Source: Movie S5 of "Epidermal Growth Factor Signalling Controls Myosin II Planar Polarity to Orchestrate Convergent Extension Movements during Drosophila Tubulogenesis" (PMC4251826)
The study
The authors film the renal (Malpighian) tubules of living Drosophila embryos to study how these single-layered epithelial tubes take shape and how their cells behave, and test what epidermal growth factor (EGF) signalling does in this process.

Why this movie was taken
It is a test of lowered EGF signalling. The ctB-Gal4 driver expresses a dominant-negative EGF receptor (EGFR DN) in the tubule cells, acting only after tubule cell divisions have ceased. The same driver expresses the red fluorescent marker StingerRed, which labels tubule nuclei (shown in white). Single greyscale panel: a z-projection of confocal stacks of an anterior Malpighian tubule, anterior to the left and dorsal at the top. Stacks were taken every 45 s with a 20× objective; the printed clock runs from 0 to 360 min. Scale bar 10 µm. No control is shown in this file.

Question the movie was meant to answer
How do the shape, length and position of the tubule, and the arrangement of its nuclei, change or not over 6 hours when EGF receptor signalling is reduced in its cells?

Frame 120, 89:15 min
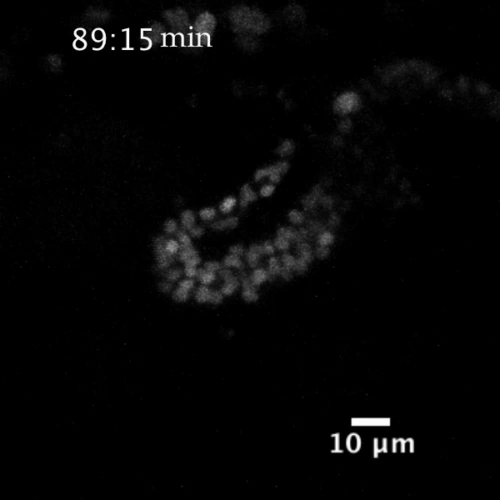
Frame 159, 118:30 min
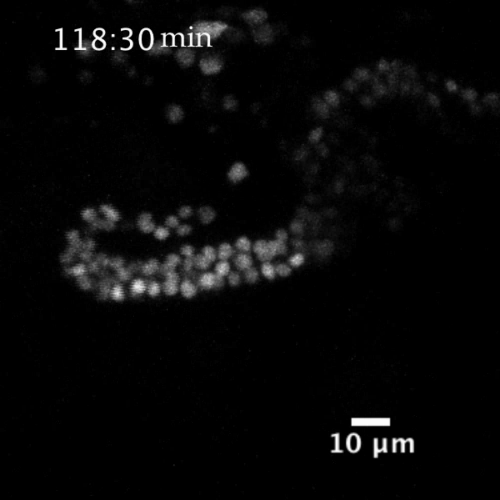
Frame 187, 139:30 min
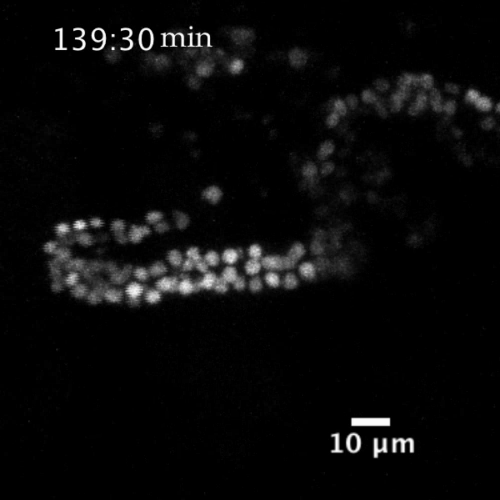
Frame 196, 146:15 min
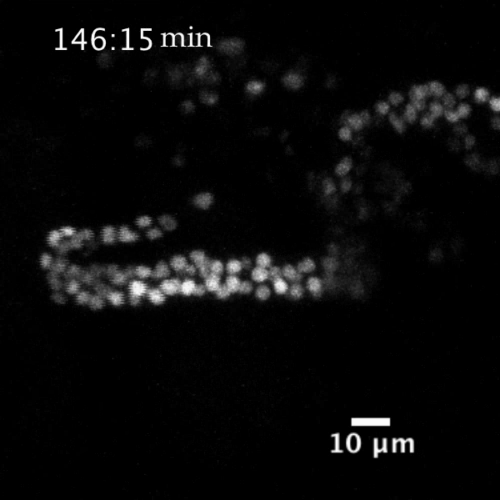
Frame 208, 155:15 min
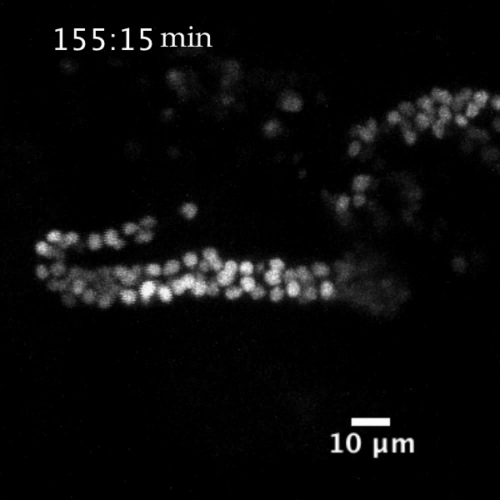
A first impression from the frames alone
The tip cell seems to leave the nuclear arc in a brief fast run just before the tubule's advance stalls. Seen: at about 72-92 min the tip cell nucleus lies at the front end of the dim nuclear arc, as if continuous with it. Between 92:15 and 112:30 it travels roughly 28 µm (about 1.4 µm/min), against about 0.8 µm/min at 72-89 min and under 0.5 µm/min at 112-123 min. At 102:45 its nucleus is drawn out along the direction of travel, and nuclei at the arm's free end look elongated too. Its gap to the arm shrinks from about 20 to 12-14 µm, and the arm stops lengthening. Established: in other work tip cells anchor the distal end and their loss lets the distal arm shrink. Inference: the tip cell may lose an attachment here, so that stored tension is released, the distal arm recoils and later elongation has nothing to pull against. Speed and nuclear stretch fit a release event; the notes described only a gradual approach.

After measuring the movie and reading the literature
Tip cell's forward dash resembles known anchor release
In one fly embryo with reduced EGF-receptor signalling, the one visible cell at the tip of the kidney tubule dashed forward about 30 µm in 20 minutes with a stretched nucleus and then slowed; this resembles the detach-and-move steps already described for normal tip cells, but whether it let go of anything, and whether it affected the tubule's growth, cannot be told from labelled nuclei alone.

The tip cell sits beyond the end of the tubule's distal arm. In the single EGFR DN embryo available, its nucleus makes one brief fast run. What cannot be tested comes first: no contact, membrane, muscle or true depth is visible, and there is no second EGFR DN embryo with labelled nuclei, so release and its consequences are inferred.

The run itself is seen. The tracked nucleus coincides with the authors' starred tip cell. It covers 29.6 µm between 92 and 112 min, reaching 1.9 µm/min at 104-108 min, then 0.15-0.4 at 119-127 min. Arc nuclei are almost still in the fastest interval (0.06 µm/min). The nucleus stretches to an axis ratio of 2.5 at the peak and then rounds up. Earlier bouts reached 1.0-1.2 µm/min, so this is a doubling at most, not a snap.

Release of a contact is plausible and known in kind. Wild-type tip cells hold an alary muscle for about 30 min, then detach, recoil forward and rebind over about 25 min (PMC3898071). The run length fits. The rest of the rhythm does not fit well: no full hold is seen before the run, and the pause after it lasts only 10-15 min. The control tip cell also leaves a dim nuclear row and speeds up, to about 1.0 µm/min, in a tubule that keeps elongating: one embryo against one.

Passive carriage is the main rival. In the reconstruction the four distal cell groups speed up together with the tip cell, and gut movement displaces tubules. Direct tracking shows a slower arm end with no peak of its own, but that tracker drifts, and the reconstruction is sampled every 9 min. Active crawling would also stretch the nucleus.

That the run stops the tubule is untested. For it, the kink slows right at and after the run, and the distance from tip cell to red cells falls from 43.8 to 35.1 µm between 80 and 130 min. Against it, the arm portion from end cells to red cells stopped lengthening at 80 min, some 25 min before the fast phase, and then kept its length; the kink does not jump. The paper attributes poor elongation to failed intercalation.

Fig. 3D shows only start and end stills, and the text read does not mention the run. What is left as new is one measured tip-cell run in one EGFR DN embryo. Membrane and muscle labels in several embryos would be needed to go further.

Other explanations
1) Passive carriage with the distal arm or gut (about 25%). For: in S6 all four distal groups (silver, yellow, green, red) peak with the tip cell at about 110 min, at about 1.5 µm/min; the paper says gut morphogenesis displaces tubules; the control tip also speeds up. Against: in S6 the cyan and orange groups nearer the kink fall to about 0.5 µm/min at 105-112 min and the arc is still; directly tracked, the arm end makes only 0.8-1.0 µm/min then, with no peak of its own (1.09 at 78 and 1.15 at 100 min). The arm groups also reached about 1.2-1.5 µm/min at 60-75 min, so their peak is not unique to the run. S6 timing is coarse (9-min sampling), and the direct tracker drifts. 
2) Active crawling by a protrusive tip cell (about 15%). A stretched nucleus fits this too; nuclear label cannot separate it from recoil. 
3) Movement in depth alone (about 3%). z is hidden in both movies. 
4) Release from the nuclear arc in particular (under 10%, a version of the main reading). For: the tip cell overlaps front arc nuclei and leaves them at about 93-105 min while they stay. Against: 1 of 1 control tip cells also leaves a similar dim row; contact at one depth is not shown. That the arc is the posterior tubule is inferred from the S1 legend.

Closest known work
Nearest: PMC3898071 (Weavers and Skaer 2013; opened). Wild-type anterior tip cells bind alary muscles A5/A6, A4/A5, then A3/A4, detach when forward movement overcomes adhesion, and recoil forward; ablation gives recoil and a shorter distal region. Same: cell, direction, run of 20-25 min. Differs: no EGFR DN case, tip speed or nuclear stretch in the passages read; their movies were not available. Left as new: one measured run with nuclear stretch in one EGFR DN embryo. 
PMC4251826 (source, opened): same movie, run not reported. 
PMC10822924 (opened): review restating sequential adhesion. 
PMC2941037 (abstract only): guidance of renal tubule outgrowth. 
Four searches found no report of this run.

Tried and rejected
Frame drift or splice: rejected. Misidentified nucleus: rejected by the S6 star. Specificity to EGFR DN: not established, as 1 of 1 controls shows a weaker version. Recoil of the arm itself: not seen in end-to-red distance, though tip-to-red distance does fall. My first version called the run-and-pause rhythm a match to the literature; the pause here is too short for that, so I withdraw it. The S1 arm-end tracker jumps between nuclei late on and is not used there; the main-movie arm-end matcher drifts (gap 8 against 14 µm in S6), so it serves only for rough speed. S2 star speed has no scale (render pixels) and shows a mild rise at 98-110 min no larger than its earlier bouts. S7/S8: no identifiable tip cell.

